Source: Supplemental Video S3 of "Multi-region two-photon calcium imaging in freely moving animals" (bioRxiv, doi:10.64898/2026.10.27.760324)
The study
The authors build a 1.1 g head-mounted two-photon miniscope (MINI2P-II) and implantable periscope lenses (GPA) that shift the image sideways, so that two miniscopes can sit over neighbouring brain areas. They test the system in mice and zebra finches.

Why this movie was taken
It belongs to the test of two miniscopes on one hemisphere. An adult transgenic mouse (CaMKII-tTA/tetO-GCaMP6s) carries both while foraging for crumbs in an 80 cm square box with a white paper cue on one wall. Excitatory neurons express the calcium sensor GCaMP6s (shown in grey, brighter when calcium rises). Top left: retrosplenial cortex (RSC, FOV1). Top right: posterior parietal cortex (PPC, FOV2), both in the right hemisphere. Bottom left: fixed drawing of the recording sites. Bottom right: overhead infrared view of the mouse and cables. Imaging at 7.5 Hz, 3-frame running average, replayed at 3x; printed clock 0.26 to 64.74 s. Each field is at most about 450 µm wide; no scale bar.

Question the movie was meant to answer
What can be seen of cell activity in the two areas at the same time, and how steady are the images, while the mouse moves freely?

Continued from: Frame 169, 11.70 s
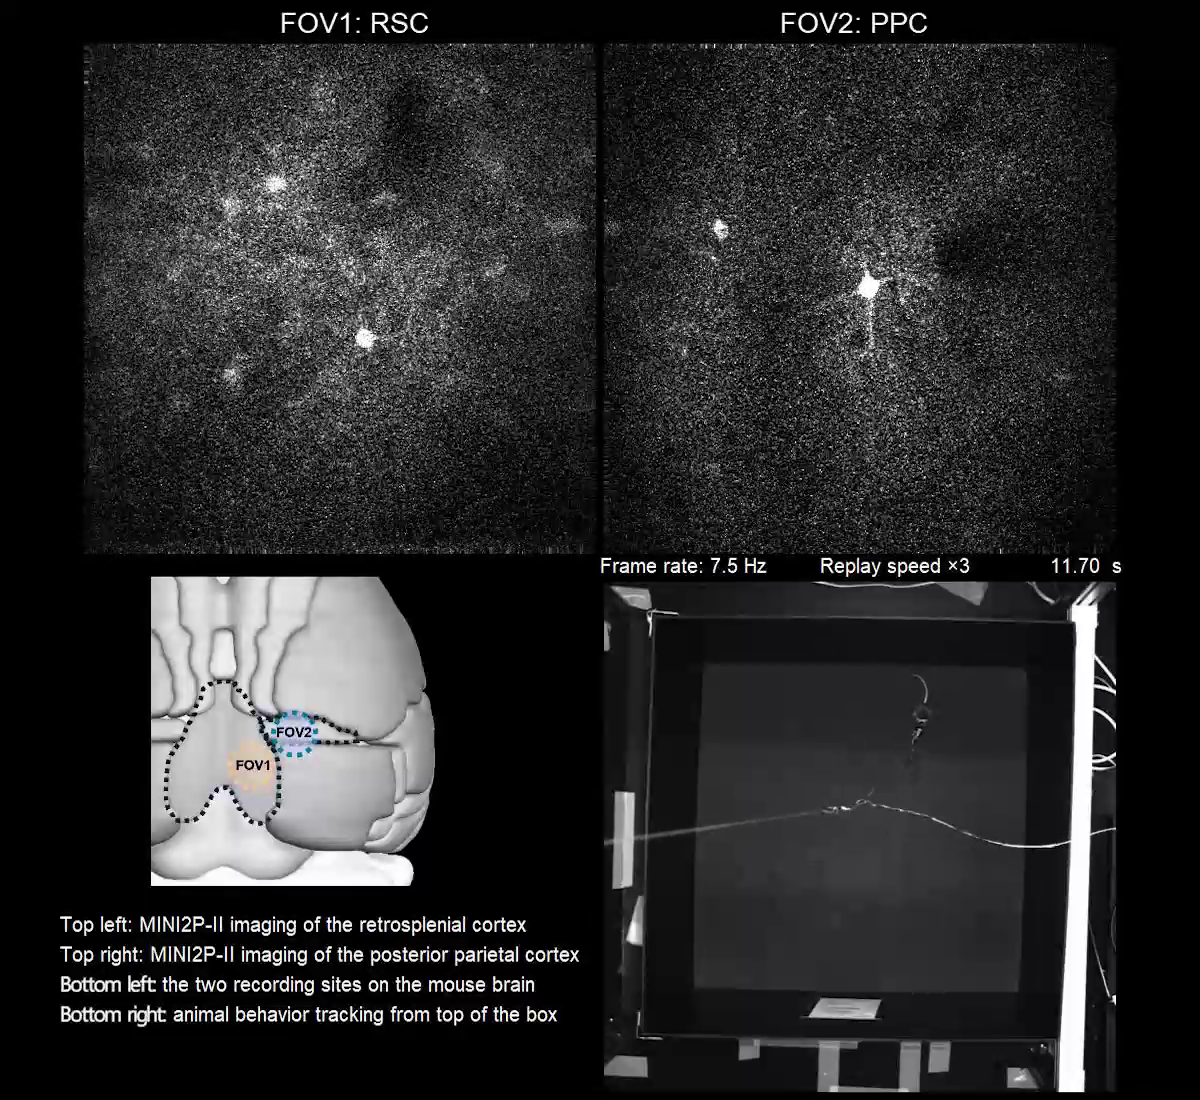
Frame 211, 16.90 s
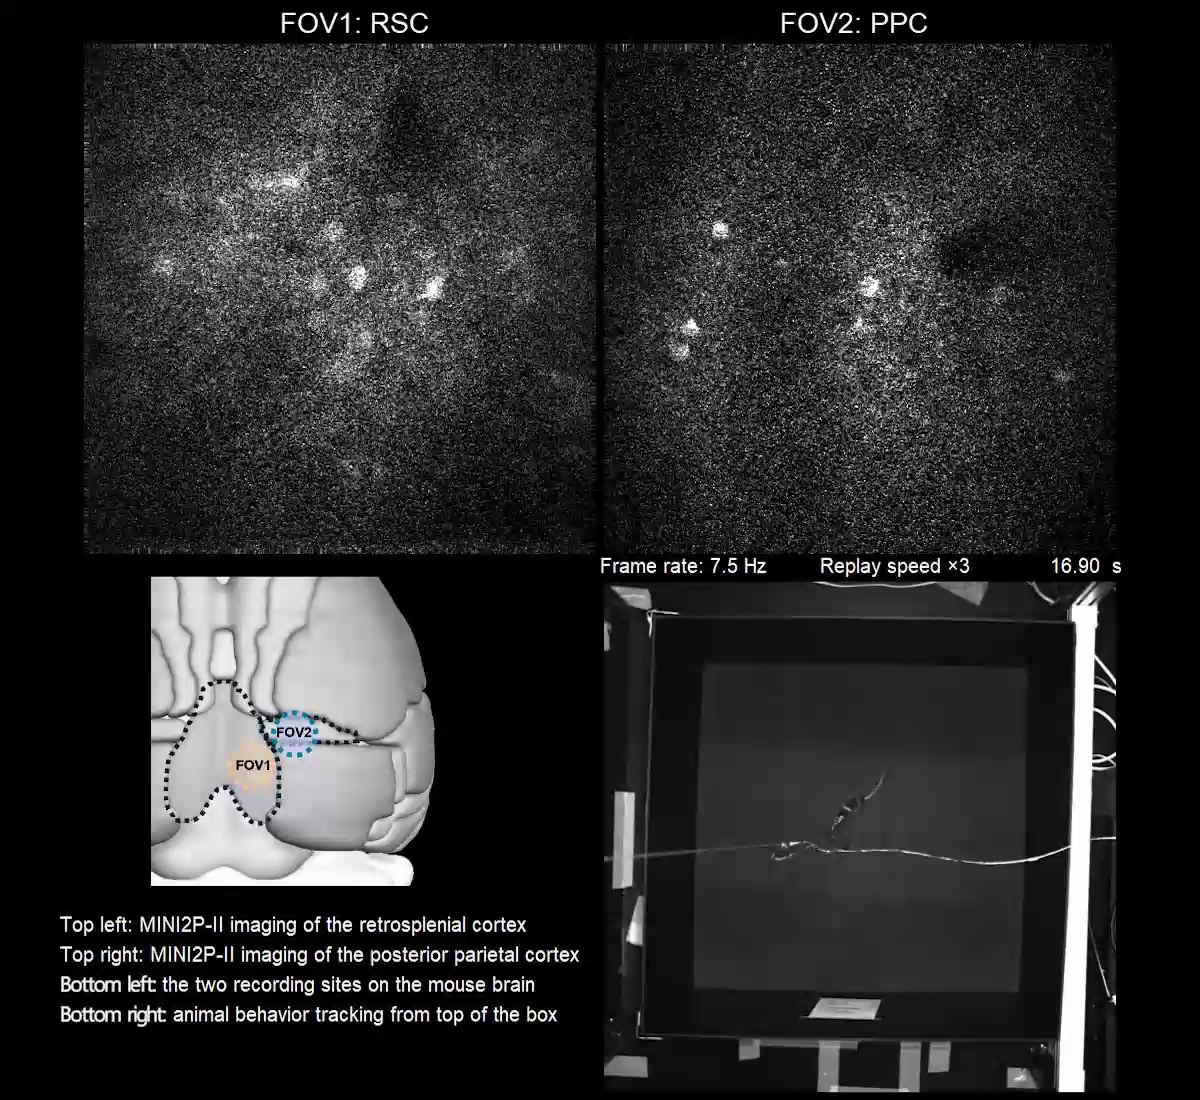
RSC passes activity through a series of neurons as the mouse creeps from near the wall toward the middle of the box. The cell by the vessel fades over 12-13.5 s as two others flare, one by 12.5 s and a mid-field cell by 12.9 s; a neighbour takes over between 15.2 and 16.0 s, and a further cell is bright by 16.5 s. The earlier mid-field cell dims by 13.7 s but is bright again from 14.3 to 16.0 s, which suggests a fresh burst. The sequence could follow changing position, heading or self-motion; a single pass cannot separate them.

In PPC, the dendrites of the strongly active neuron dim by about 12.2 s, whereas its soma stays bright until about 16.0 s. Dendritic GCaMP6s transients are faster than somatic ones in other cortical pyramidal cells [PMC6974354], which fits. Continued firing probably sustains the soma, helped by slow sensor decay. Around the time it dims, two neighbouring PPC cells far from the vessel brighten, the first by 15.7 s while the soma is still intense and the second by 16.9 s, and another that had faded returns. Vessel shadows and recurring cells stay in place, so lateral tissue shift does not explain these changes.

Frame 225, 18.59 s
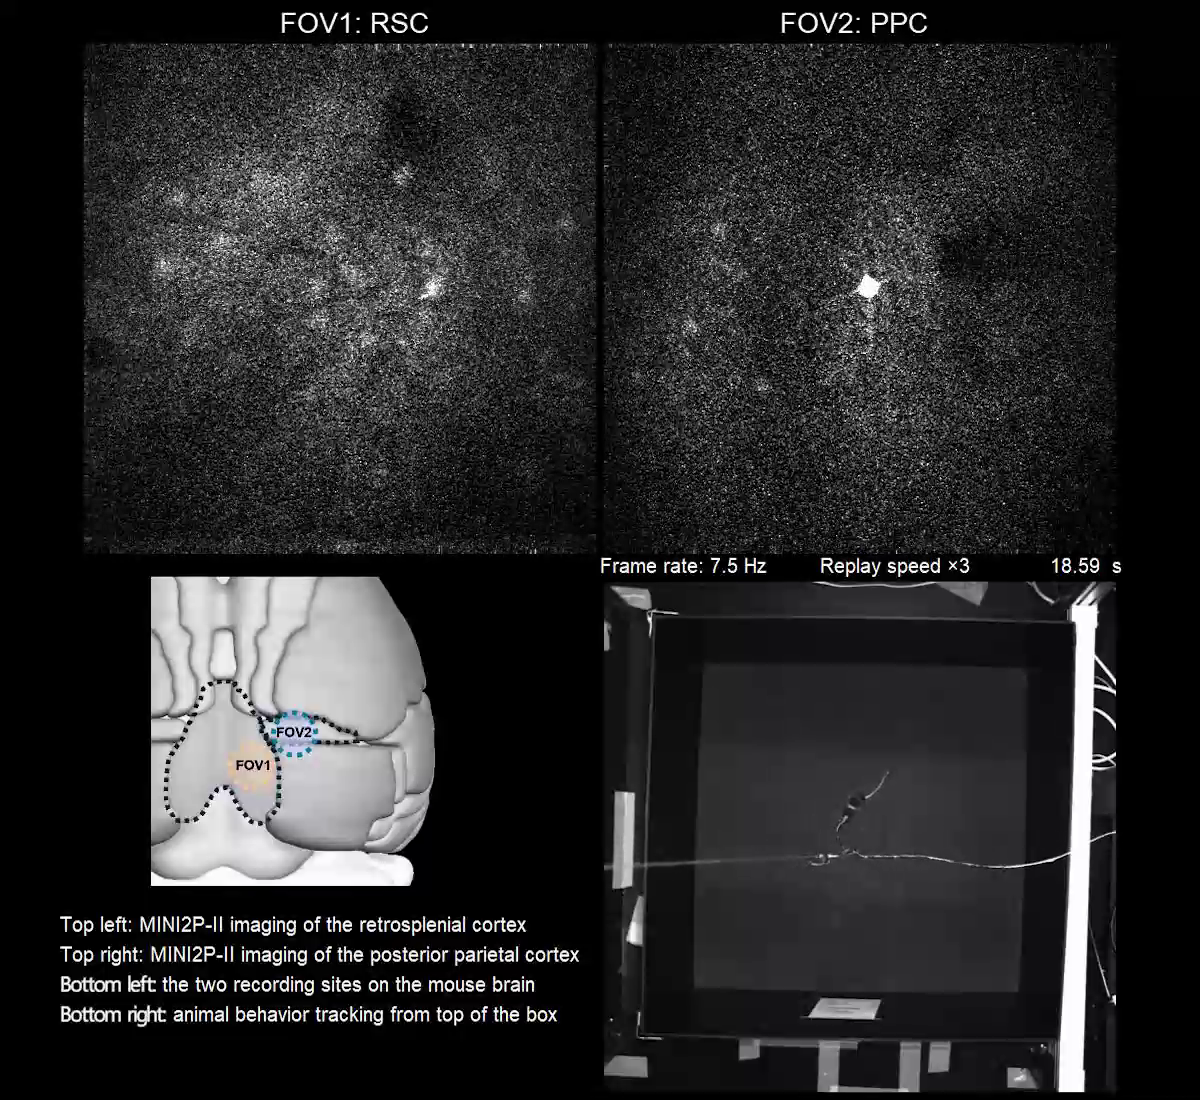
The PPC neuron that flared near 11.3 s fires another probable intense burst. Its soma, dimming at 16.9 s, brightens abruptly between about 17.2 and 17.55 s as short processes light up around it, consistent with action potentials again invading the dendrites. The processes are much fainter than in the first burst, so fewer or slower spikes may have reached the dendrites, and most fade within about half a second while the soma stays intense to 18.59 s. Its signal is saturated, so continued firing cannot be distinguished from slow decay. The PPC cells far from the vessel fade meanwhile, one of the neighbouring pair before the other, so the burst is not part of an area-wide rise.

In RSC, the bright mid-field neuron dims by 17.55 s, and several moderately active cells around it become clearer by 17.8 s, including one beside the vessel shadow. Most then weaken, but one bright cell persists.

The mouse barely moves, so locomotion is an unlikely trigger for the PPC burst; small head movements, planning or internal input remain possible. Stable vessel shadows and the single-cell scale of the flare argue against a focus shift as its main cause.

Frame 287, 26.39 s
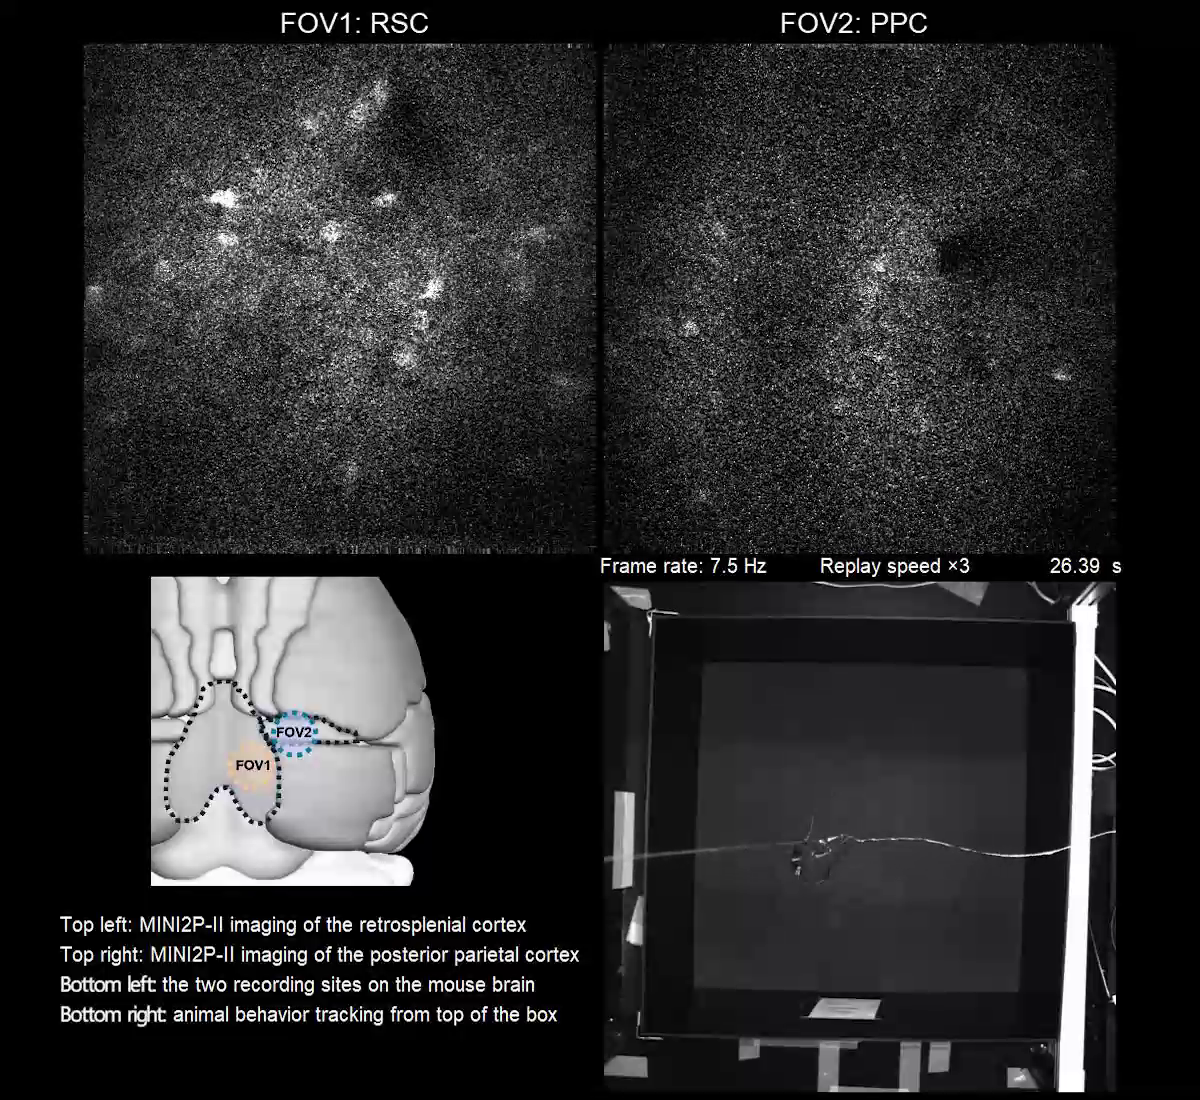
RSC goes through a lull and then recruits a large group of neurons as the mouse starts to move again. While the animal is nearly still, a mid-field neuron flares by 19.9 s and another, farther from the vessel, by 21.3 s. By 22.5 s almost all RSC cells have faded and the haze between them is slightly dimmer, so firing has probably slowed; the cell farther from the vessel alone stays moderately bright. A few return by 23.8 s, and by 25.1 s many are bright at once, including a row of neighbouring somata. More appear by 25.7-26.4 s, some at the vessel's edge. Meanwhile the mouse turns and shifts a short way toward the cue side, so self-motion or heading input could drive the recruitment. A slight focus change may exaggerate both phases.

In PPC, the strongly active neuron stays intense until about 19.9 s and is much dimmer by 21.3 s, as expected once firing slows. Another soma flares near 23.5-23.8 s and fades, a few cells including one beside the strongly active neuron brighten briefly near 25.0 s, and one beyond the vessel appears by 26.4 s. PPC shows no recruitment on RSC's scale.

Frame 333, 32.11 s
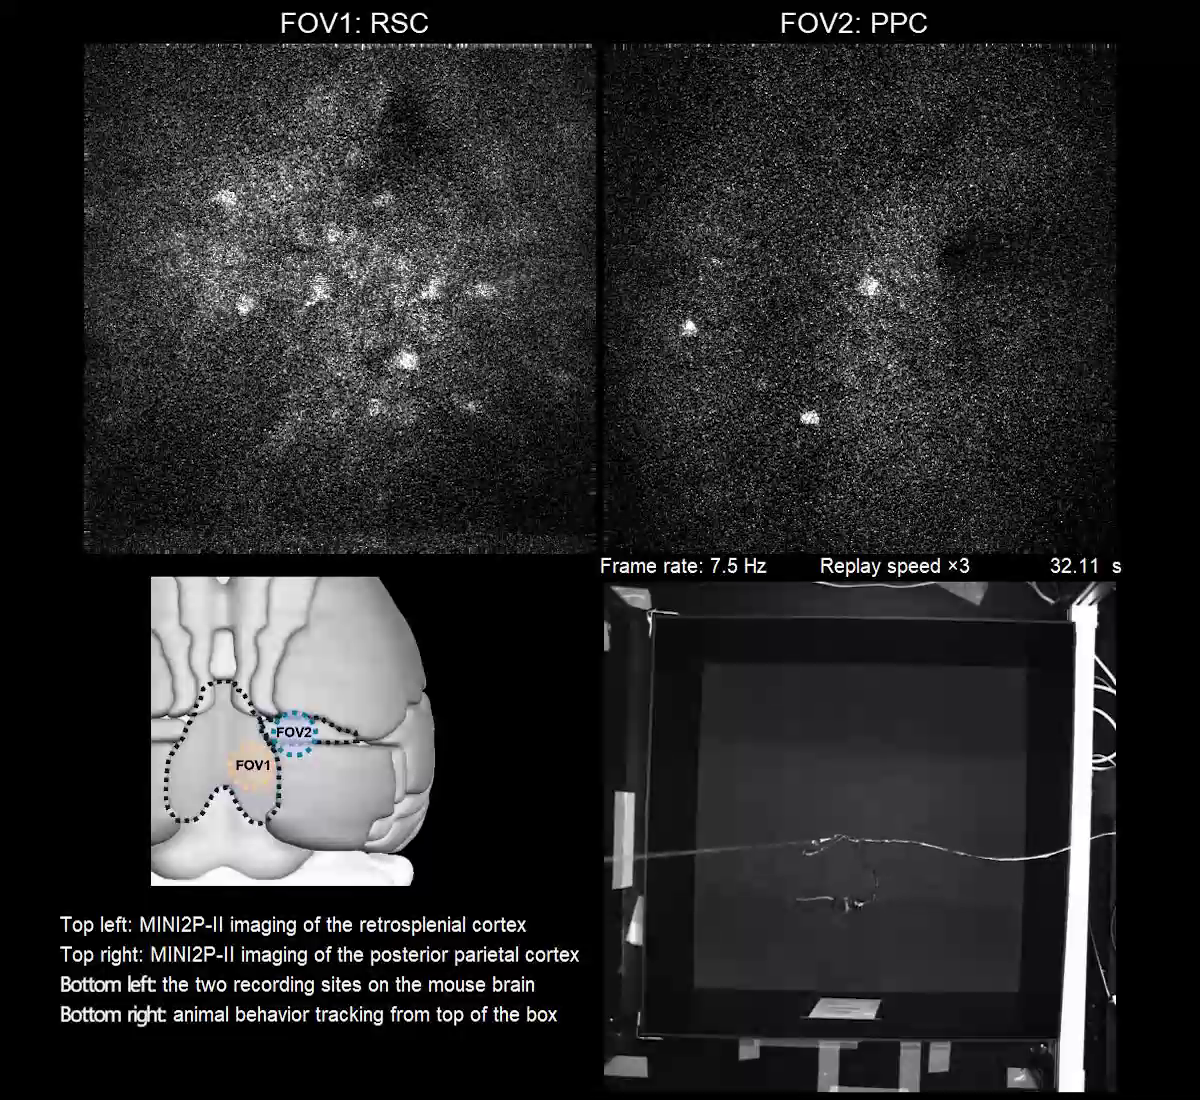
PPC now joins the activity with a few strongly active neurons, while RSC keeps its large group going by replacing members. In PPC, the neuron that burst at 11.3 and 17.5 s fires again by 26.9 s, once more with short processes faintly lit. An adjacent soma and a third far from the vessel are bright by 27.4 s. The adjacent cell fades by 29.3 s. The bursting neuron dims by 30.3 s, just as the distant cell strengthens again, before both are visible together. Such alternation suggests separate bursts, and a uniform brightness change could not produce it. A fourth soma flares by about 31.5 s.

In RSC, a mid-field neuron brightens by 27.9 s, stays near its peak until about 29.5 s and declines over the next few seconds, too long for one transient, so its firing probably continues and then tapers. A vessel-edge cell follows a similar course, and a lower soma flares near 29.5-30.6 s. One member of the row persists, another fades by 30.3 s, and a third, fading since about 27.4 s, is bright again at 32.1 s.

The mouse changes orientation and shifts slightly toward the cue, so heading or self-motion could drive this turnover. Persistent landmarks argue against lateral tissue shift.

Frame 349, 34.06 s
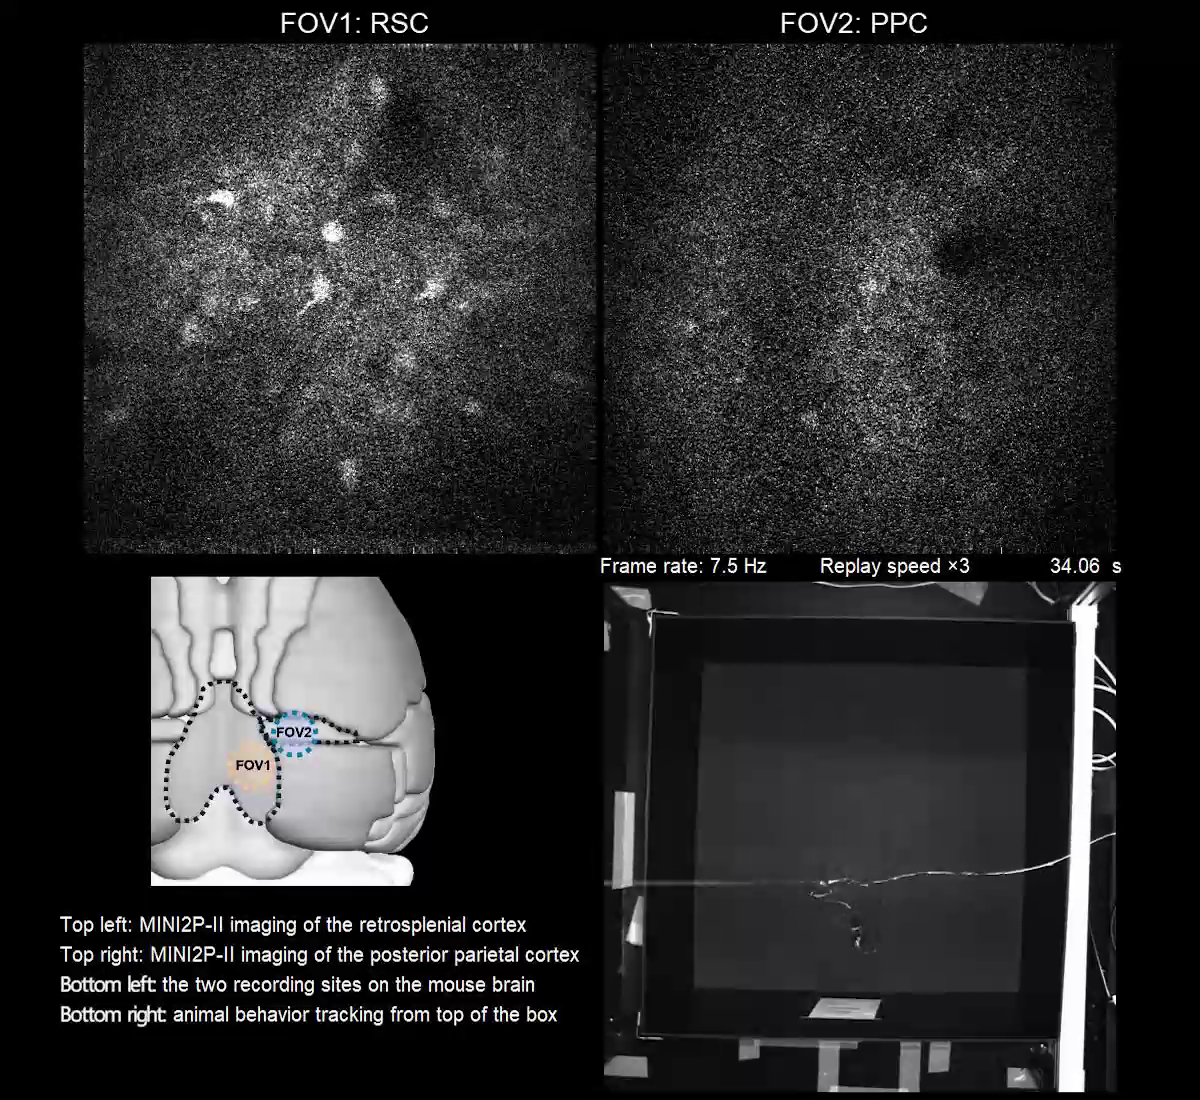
RSC passes activity to new neurons while PPC falls nearly silent, and both changes start before the mouse's clearest turn. In RSC, a mid-field soma brightens by 32.76 s and stays intense, while the previously brightest neuron fades from about 32.9 s. A neuron low in the field rises by 33.15 s, peaks near 33.6 s and dims by 34.06 s, as expected after a brief burst. A bright neuron on the side away from the vessel first dims, then flares by 33.54 s, suggesting renewed firing. A central soma stays bright with a short process, probably a proximal dendrite, lit beside it.

In PPC, three somata fade one after another. The cell far from the vessel declines from 32.1 s, the neuron of the earlier strong bursts from about 32.8 s, and the third holds until about 33.0 s and then drops fastest; all are faint by 34.06 s. Firing has probably slowed in each. The staggered starts, and haze that recovers while the somata dim, argue against a shared focus shift.

The mouse changes posture slightly before reorienting toward the cue between 33.67 and 34.06 s. The completed turn cannot explain the earlier changes, but small head movements or turn preparation could.

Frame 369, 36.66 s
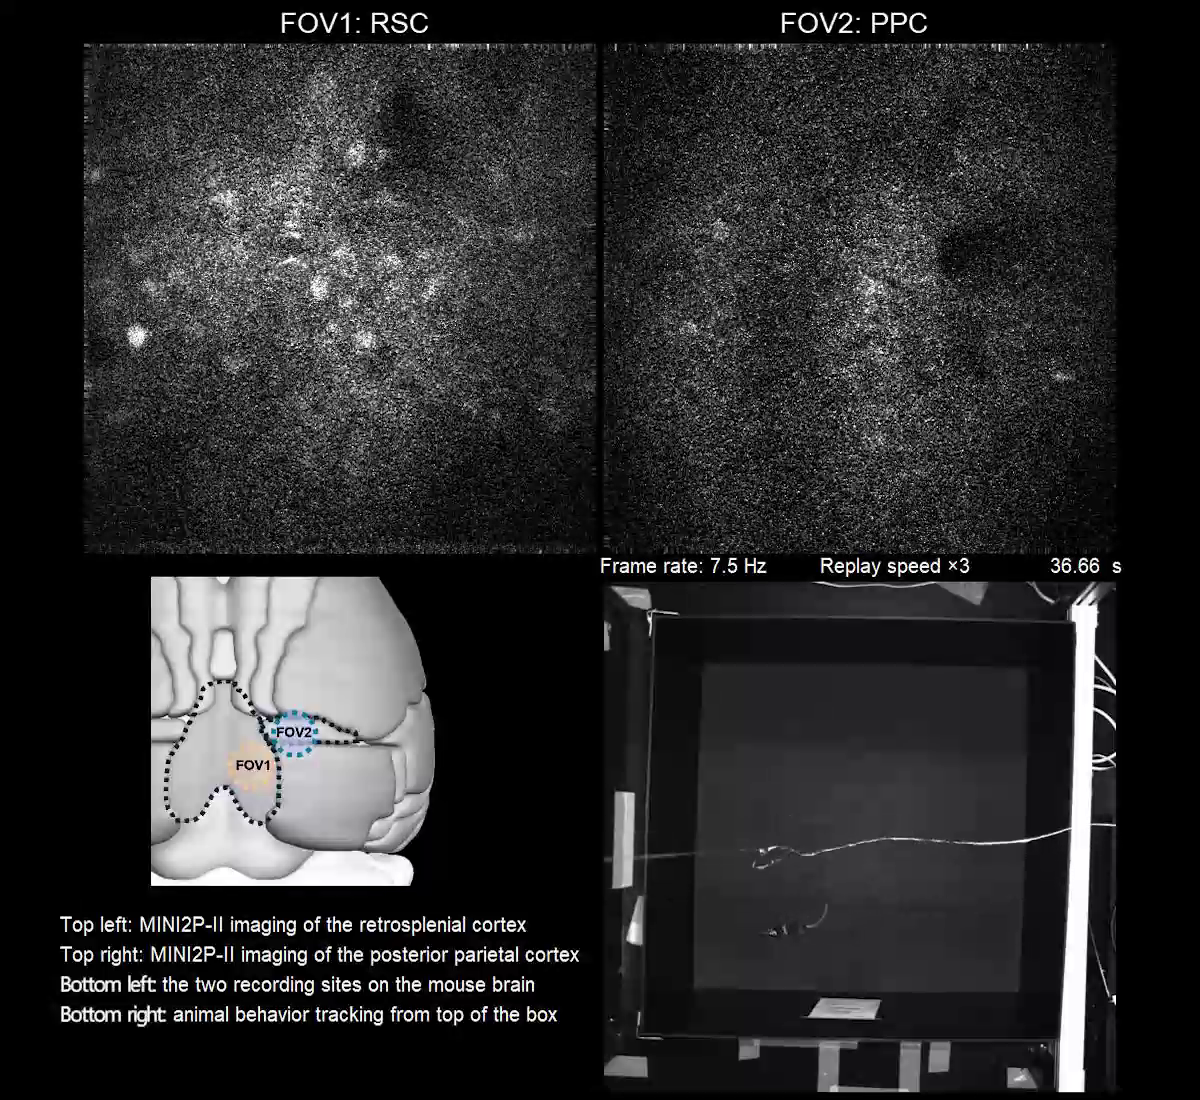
PPC comes out of its near-silence within about half a second, and its neurons then fire one after another. A soma far below the vessel shadow flares by 34.45 s, is still bright at 35.6 s and fades by about 36.4 s, longer than a single short burst would last, while a cell at the vessel edge lights only briefly near 34.5 s. The neuron of the earlier strong bursts rises while the first declines, peaks near 35.6-35.9 s and then dims. These opposite changes argue against focus alone.

RSC also changes members. Its bright mid-field soma dims by about 35 s, and the low neuron fades. A soma by the vessel brightens by 34.8 s, a neuron far to the side away from the vessel is bright by 35.2 s and stays intense, and another flares by 36.27 s. The central soma persists while its process disappears. Short bright arcs also build up on both sides of a small dark structure, probably a vessel, between about 35.4 and 36.1 s; they could be dendrites beside it or a slight focus change.

The mouse swings parallel to the cue wall by about 34.6 s, then creeps along it. The far-side RSC neuron follows the turn, so heading input is plausible, whereas the first PPC flare occurs during the turn and could accompany turn preparation or head rotation.

